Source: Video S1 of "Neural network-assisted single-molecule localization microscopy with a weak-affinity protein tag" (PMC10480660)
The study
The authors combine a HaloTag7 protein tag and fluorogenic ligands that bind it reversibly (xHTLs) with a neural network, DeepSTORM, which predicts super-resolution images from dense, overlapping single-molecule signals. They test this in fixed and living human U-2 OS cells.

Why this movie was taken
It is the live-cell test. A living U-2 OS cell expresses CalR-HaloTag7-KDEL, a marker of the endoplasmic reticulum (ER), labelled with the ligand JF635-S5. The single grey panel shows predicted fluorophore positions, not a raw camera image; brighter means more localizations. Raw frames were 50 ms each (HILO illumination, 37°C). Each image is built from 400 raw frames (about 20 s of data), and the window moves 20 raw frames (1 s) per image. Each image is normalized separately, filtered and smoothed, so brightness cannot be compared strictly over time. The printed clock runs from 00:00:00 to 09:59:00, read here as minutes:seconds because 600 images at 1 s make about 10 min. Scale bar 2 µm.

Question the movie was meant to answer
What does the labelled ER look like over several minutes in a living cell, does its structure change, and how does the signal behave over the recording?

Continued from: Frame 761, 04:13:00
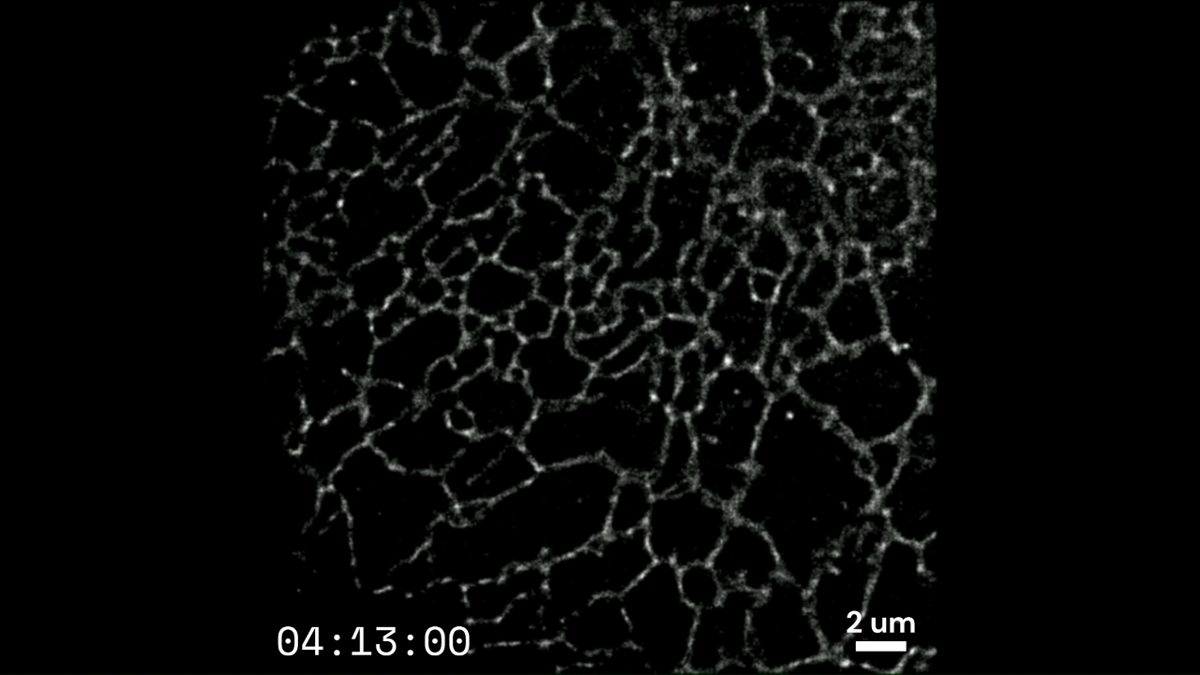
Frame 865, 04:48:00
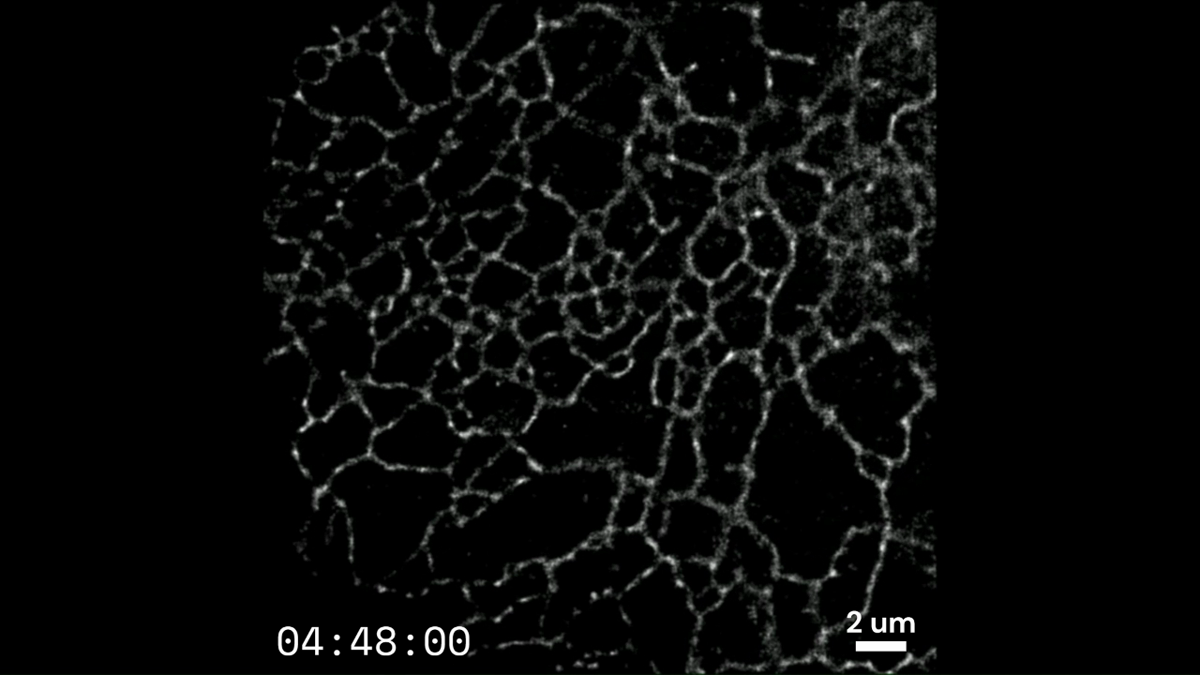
The ER is undoing some new links while consolidating others beside them. On the right, the ring that closed at 3:56 is losing its outline by 4:19 and leaves only a bright-tipped stub by 4:25, so my earlier reading of self-fusion looks less secure; reversible contact, or fusion followed by scission, would fit. Around it, two rounded polygons sharing a wall take shape by about 4:31 and sharpen through 4:48. The near-vertical tubules beside them give way to a single bowed wall by 4:42, probably because they zipped together or one slid away.

Just right of these, the sharply walled polygon loses its right wall by about 4:36 and blurs into diffuse signal, which persists farther up; rapid tubule motion or a small sheet remain possible. At lower right, an arched tubule encloses a new polygon.

At upper left, the thin parallel tubules disappear and the opening clears. At the periphery an irregular elongated loop, already present at 4:13, rounds up into a ring about 1.4 µm across by about 4:36, as expected if its tension evened out, although its outer arc is only thinly traced. Dense localizations still trace the connected network.

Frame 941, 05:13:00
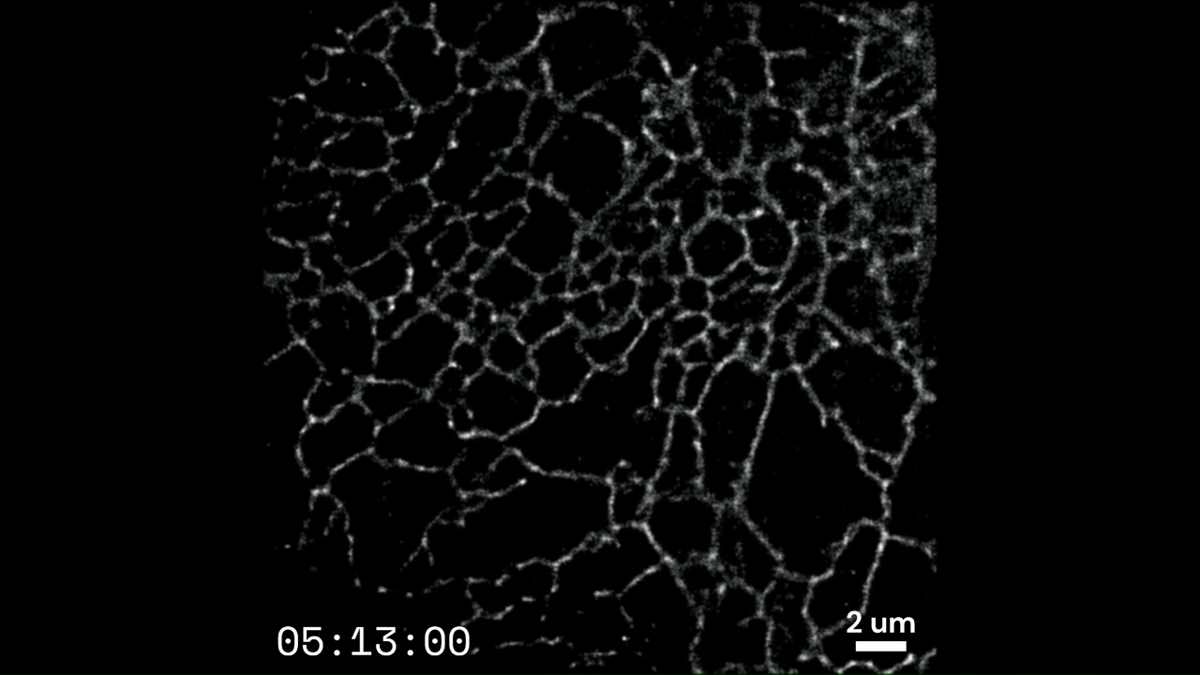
The ER is again turning moving, poorly resolved tubules into defined walls on the right, while giving up loops elsewhere. There, a short side branch extends toward the rim of the large opening below from about 4:52, and by 5:13 a straight diagonal tubule forms a new roof. The left part of the old arched roof is left as a bright-tipped stub, so the network probably transferred its support before the older link released. Above it, diffuse signal clears into an opening with a distinct left wall by 5:09-5:13, favouring moving tubules over a sheet at that spot.

The two rounded polygons persist, but the bowed tubule below them separates from their base by 5:13, and that base curls inward.

At lower left, a tubule has detached by about 5:01 and keeps a free tip. The peripheral ring at upper left opens into a hook: its thinly traced outer arc fades by about 5:00, and by 5:13 its inner arm has also parted from the wall above. Sparse sampling could explain the first gap, but the second suggests a released link. Dense tracing continues elsewhere, consistent with dye exchange.

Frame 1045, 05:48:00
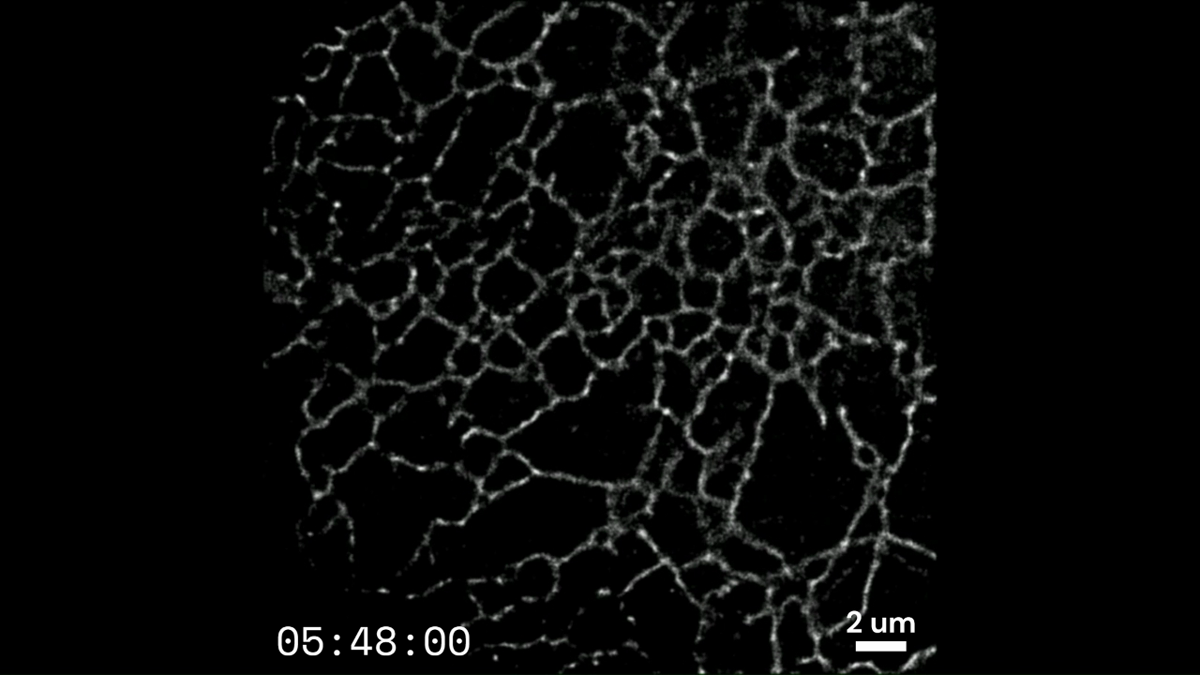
The ER is rejoining loose tubules and resolving its mobile region while severing a link elsewhere. At lower left, the detached tubule's free tip closes in on the wall above, and the gap between them gradually fills from about 5:25 to 5:48. A side branch reaches down to the same tubule by 5:19-5:25, so a triangle is outlined. Its opposite corner, however, thins as the tip arrives, so the tubule may be passing its attachment from one end to the other; fusion is plausible but not shown.

On the upper right, diffuse signal clears into a rounded polygon by about 5:36, with walls sharp by 5:48, again favouring moving tubules over a stable sheet. An irregular ring roughly 1 µm across forms nearby and persists. A diagonal strand appears inside the right-hand member of the rounded pair from 5:31, probably a tubule sliding across it.

At lower right, a long diagonal wall is held by a thin bridge between two overlapping ends. The bridge fades by about 5:25-5:28, and both free ends remain, merging two openings. Below it, the arched roof gives way to straight, crossing tubules by 5:48, consistent with tension after rearranged attachments. Dense tracing continues, so labelling still reports the network.

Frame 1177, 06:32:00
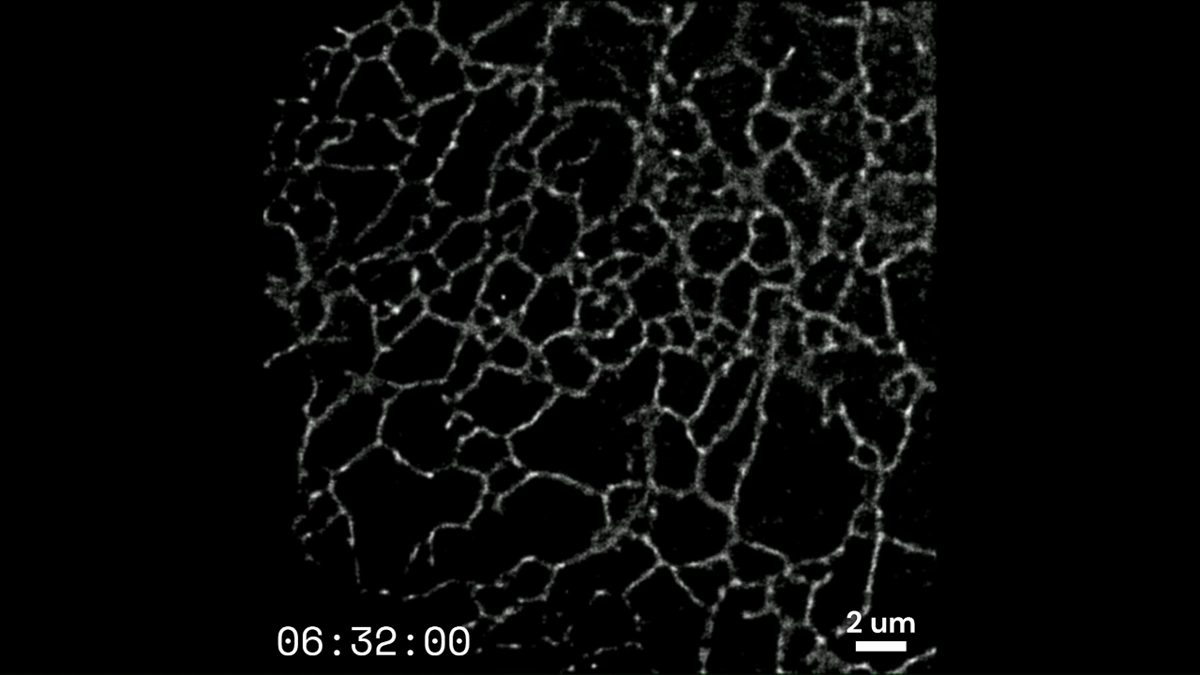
The ER is fixing loosely held tubules into straight walls on the right while dissolving other supports. Near the right edge, a vertical tubule emerges from diffuse signal by 6:03 and stays; left of it, a diagonal tubule appears by 6:10 and divides an opening. Both probably slid or extended along microtubules, then anchored. The strand crossing the right-hand rounded polygon is gone by 6:32, probably absorbed into its wall.

Lower down, diffuse tubules resolve into a six-sided polygon by 6:10. The free-ended hook above it joins the wall by about 6:17-6:25, separating two long openings, so fusion is plausible. Beside these, the roof of the largest opening dissolves into diffuse signal after 6:17.

Higher up, the recently sharpened rounded polygon loses its floor by 6:10, so clearing did not mean stability. Diffuse signal to its right persists, leaving a small sheet possible. At lower left, the triangle comes apart: its lower wall is clearly free at the left end by about 6:02-6:10 and its left wall breaks by then, while the right corner stays joined. That fits a tubule that moved its attachment to the wall above. Dense tracing continues.

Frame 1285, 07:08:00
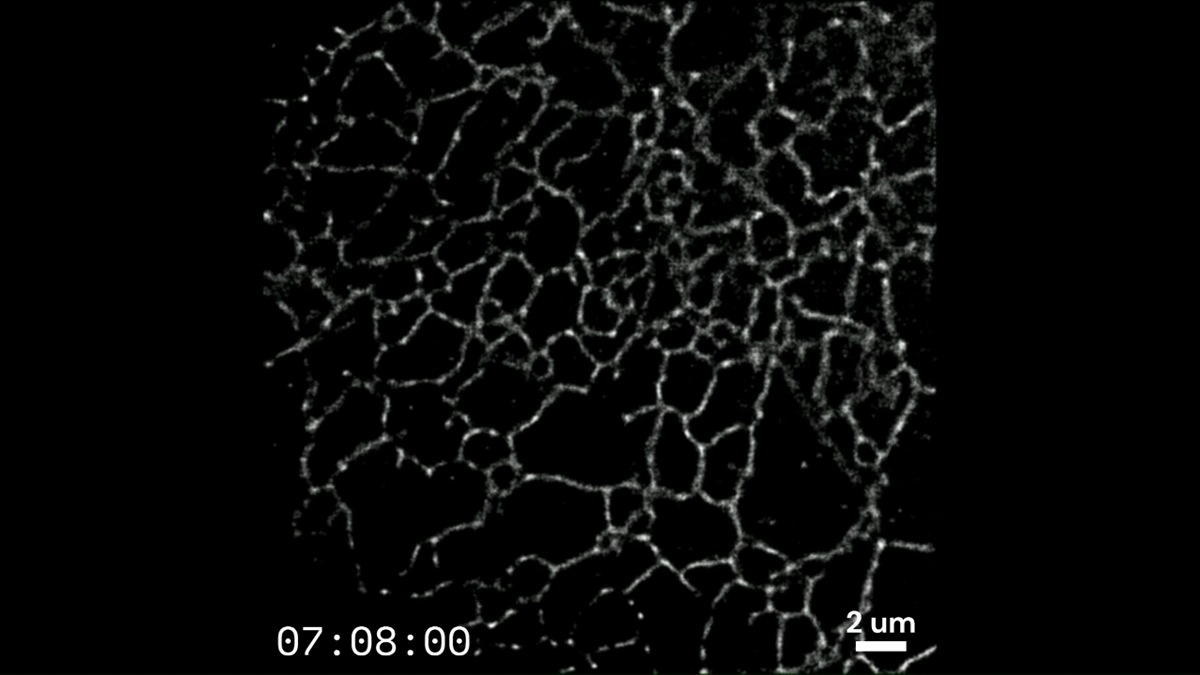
The ER is shifting attachments on the right, turning blurred, moving membrane into straight tubules while dismantling older loops. Near the right edge, the patch I kept open as a possible small sheet largely resolves by about 6:50 into tubules radiating from a junction, so mobile tubules now look likelier. Left of it, a wall with a bright tip turns toward that junction and meets it by about 7:02-7:08, so fusion is plausible.

The left-hand member of the long-lived rounded pair loses its outline from 6:44, and a straight diagonal tubule replaces its roof; the right-hand member persists. Below, a diagonal wall's left end comes free by about 7:02.

Lower down, the tubule between two long openings becomes a short cross-link by 6:50. Its upper junction probably slid down the neighbouring tubule, shortening it. A faint straight tubule cuts across the largest opening from 6:50 and persists, perhaps microtubule-guided. At lower left, a wall parts by about 6:41, whereas small rings close nearby by 7:08. Dense tracing continues.

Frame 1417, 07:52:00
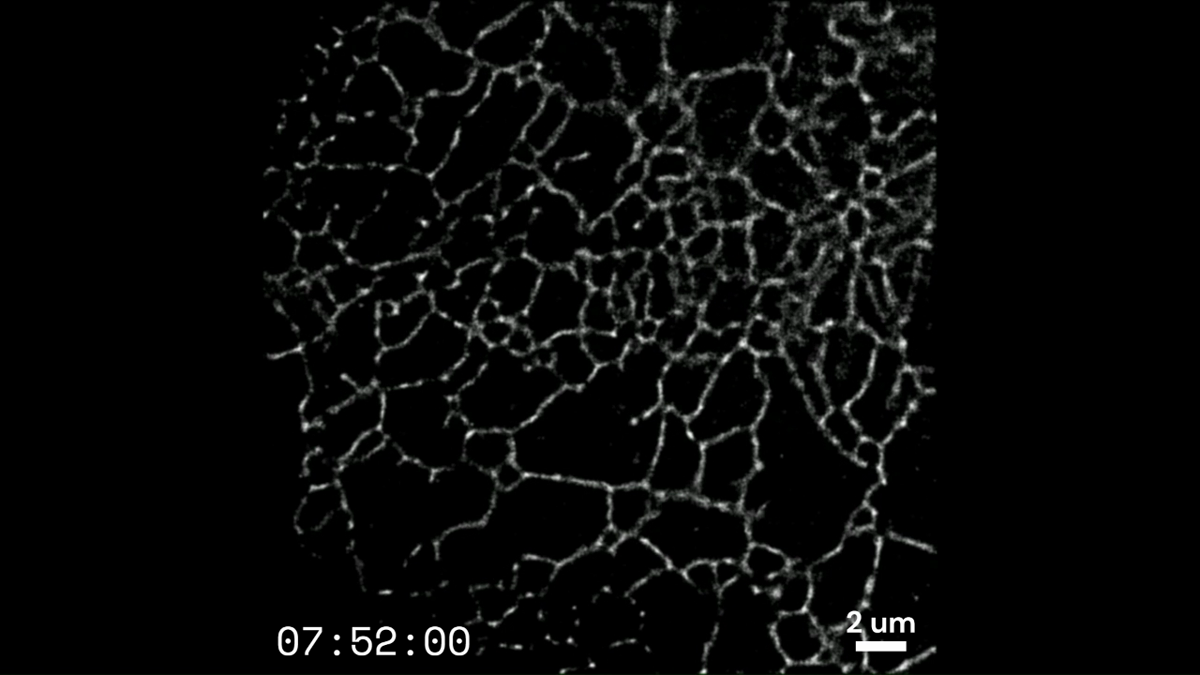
The ER is rebuilding links around the right-hand junction. By about 7:37-7:45 the junction opens into two small rings, each under 1 µm across, with tubules still radiating from them. Sliding or newly fused tubules could split a junction this way.

To the left, a bent tubule closes a rounded polygon by about 7:15-7:23, but its right wall fades from 7:37 and is lost by 7:45, so the closure was brief. Above, the walls of a neighbouring opening shift outward and its roof straightens by 7:45, probably under tension.

Lower down, the long horizontal tubule meets membrane at its free end by about 7:30, then breaks up as near-vertical tubules take over. Beneath it, diffuse signal resolves into a polygon with a sharp right wall, again favouring moving tubules over a sheet. The faint straight tubule across the largest opening bows right and sharpens from 7:37, so it was real and has probably become anchored.

Interior tracing remains dense, consistent with dye exchange; the dotted outer edge may be thin tubules or sparse sampling.

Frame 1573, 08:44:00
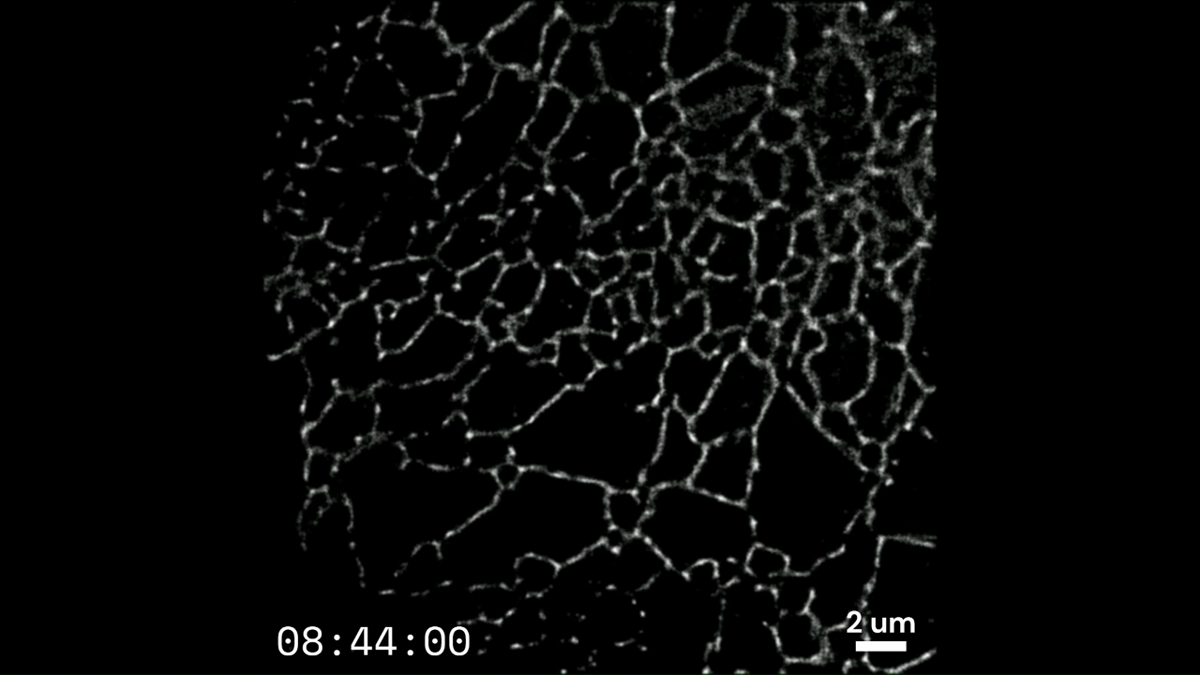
The ER is pulling its blurred right-hand membrane into straight tubules while the junction rings diverge. The upper ring widens to a lumen of about 0.7 µm by 8:06 and then closes up by about 8:17, whereas a loop with a lumen of about 0.8 µm stays at or near the lower ring's place through 8:44, partly blurred. So only half of the split junction was transient. Below, moving tubules settle by 8:27 into long, sharply walled polygons, probably as their ends anchored and tension straightened them.

Higher up, the arched roof of a large opening is drawn into a peak by 8:27, where a tubule from above joins it. A new tubule crosses underneath, then widens into a diffuse band by 8:44; sideways sweeping or flattening into a sheet would both fit.

Lower down, the free end of a long diagonal wall reaches a small ring by about 8:18 and stays attached, so fusion is plausible. At lower left, a bent wall straightens and a rounded polygon closes by 8:27.

The left periphery now looks dotted along previously continuous tubules, and the lower margin more so. Thinning localizations are likelier than fragmentation because the layout largely persists, hinting that dye exchange no longer keeps sampling even everywhere.

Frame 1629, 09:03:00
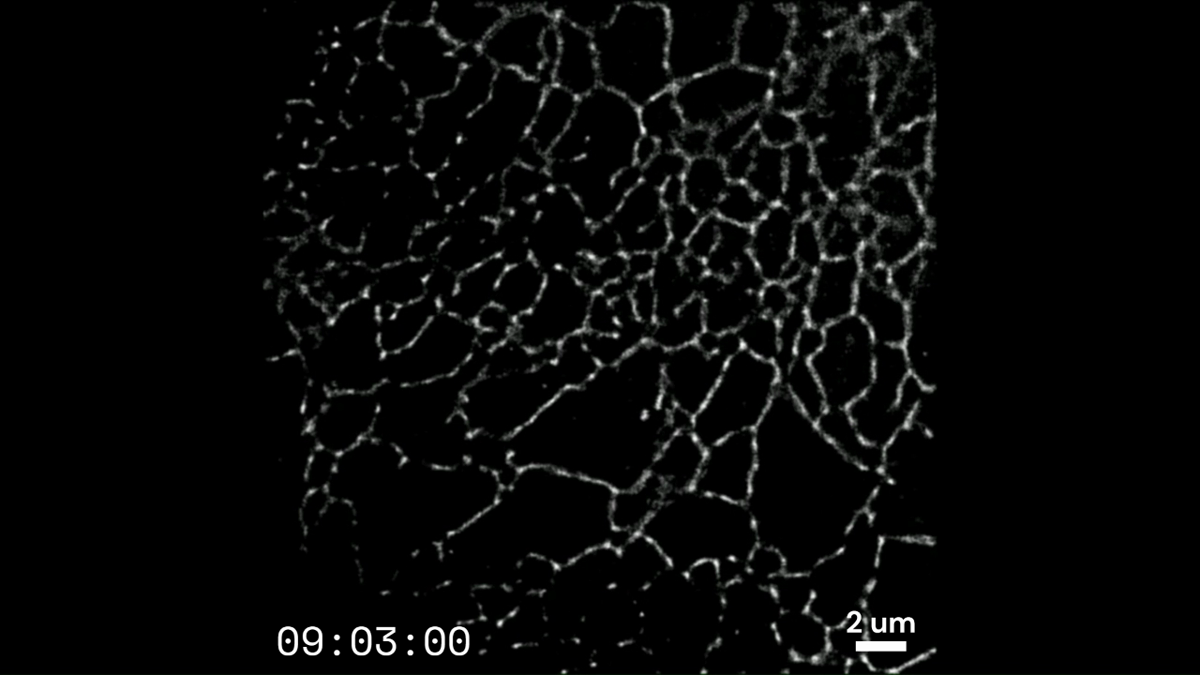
The ER is still exchanging supports within its connected network, with moving tubules on the right settling into walls as small loops close down. Under the arched roof, the diffuse band narrows toward the opening's lower side by about 8:53 and leaves a clear space by 9:03. That favours a sweeping tubule over the sheet I left possible. The roof's peak also flattens, probably as the pull from above eased.

Below, a rounded polygon takes shape by about 8:53-9:00. Farther right, a straight cross-link appears by 8:53 and caps a four-sided polygon as its slanted left wall moves upright, probably by junction sliding.

At lower right, the small ring at the foot of a long diagonal wall shrinks to a junction by about 8:56, yet the wall stays attached. Near the lower centre, a small polygon's upper corner blurs from 8:53 as its supporting tubule sweeps sideways, and a new diagonal sharpens by 9:03.

The left periphery stays dotted with much of its layout intact, again suggesting sparse sampling rather than fragmentation.

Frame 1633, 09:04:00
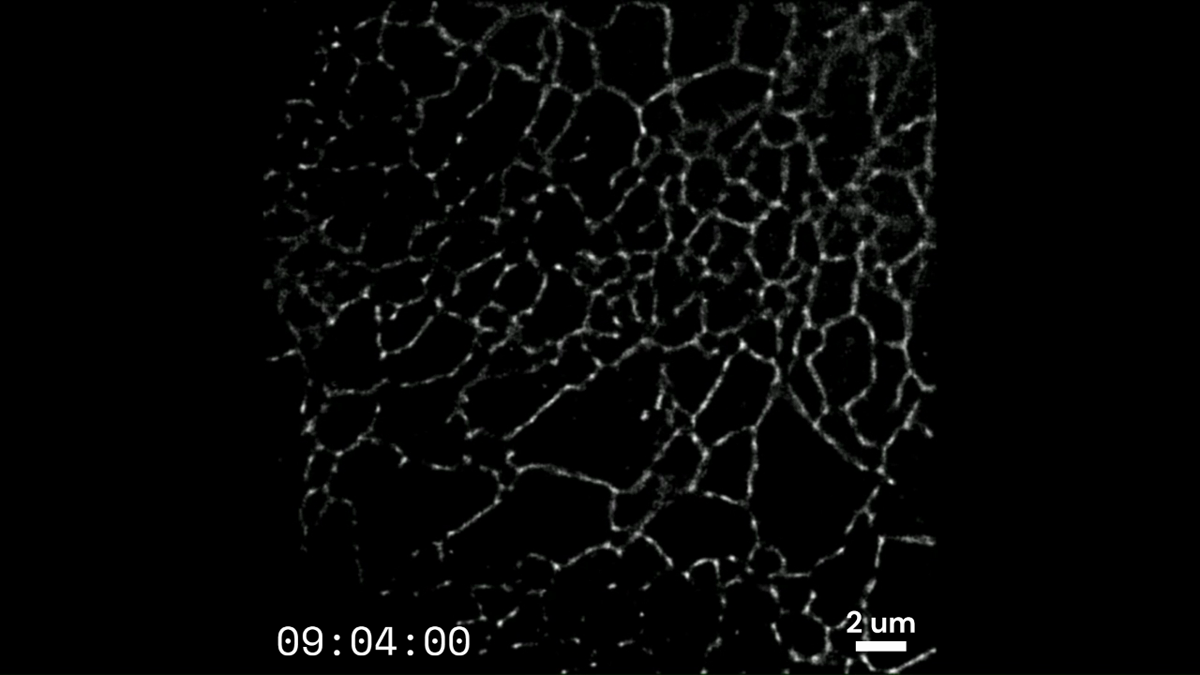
The ER shows no resolvable remodelling over this second, although its displayed signal dims everywhere at once: the polygons and free-ended tubules on the right, the diffuse membrane among them and the dotted left periphery all keep the same layout. The dimming is not a loss of ER or of tag. It takes about a quarter of the mean signal in one step, by similar proportions in every region, whereas no earlier second changes it by more than about 8%, and the two images share 19 of their 20 s of raw data. A new per-image normalization explains it best.

The rescaling weakens faint localizations by about 30% and the brightest by under 10%, so thinly sampled tubules at the left and lower edges will now look more broken than they did a second ago without any change in the membrane.

The unchanged layout does not mean the network paused, because a tubule that began to slide, fuse or detach within the last second would add too few localizations to redraw a wall. Nor does it strengthen or weaken the case for sparse sampling over fragmentation at the periphery.

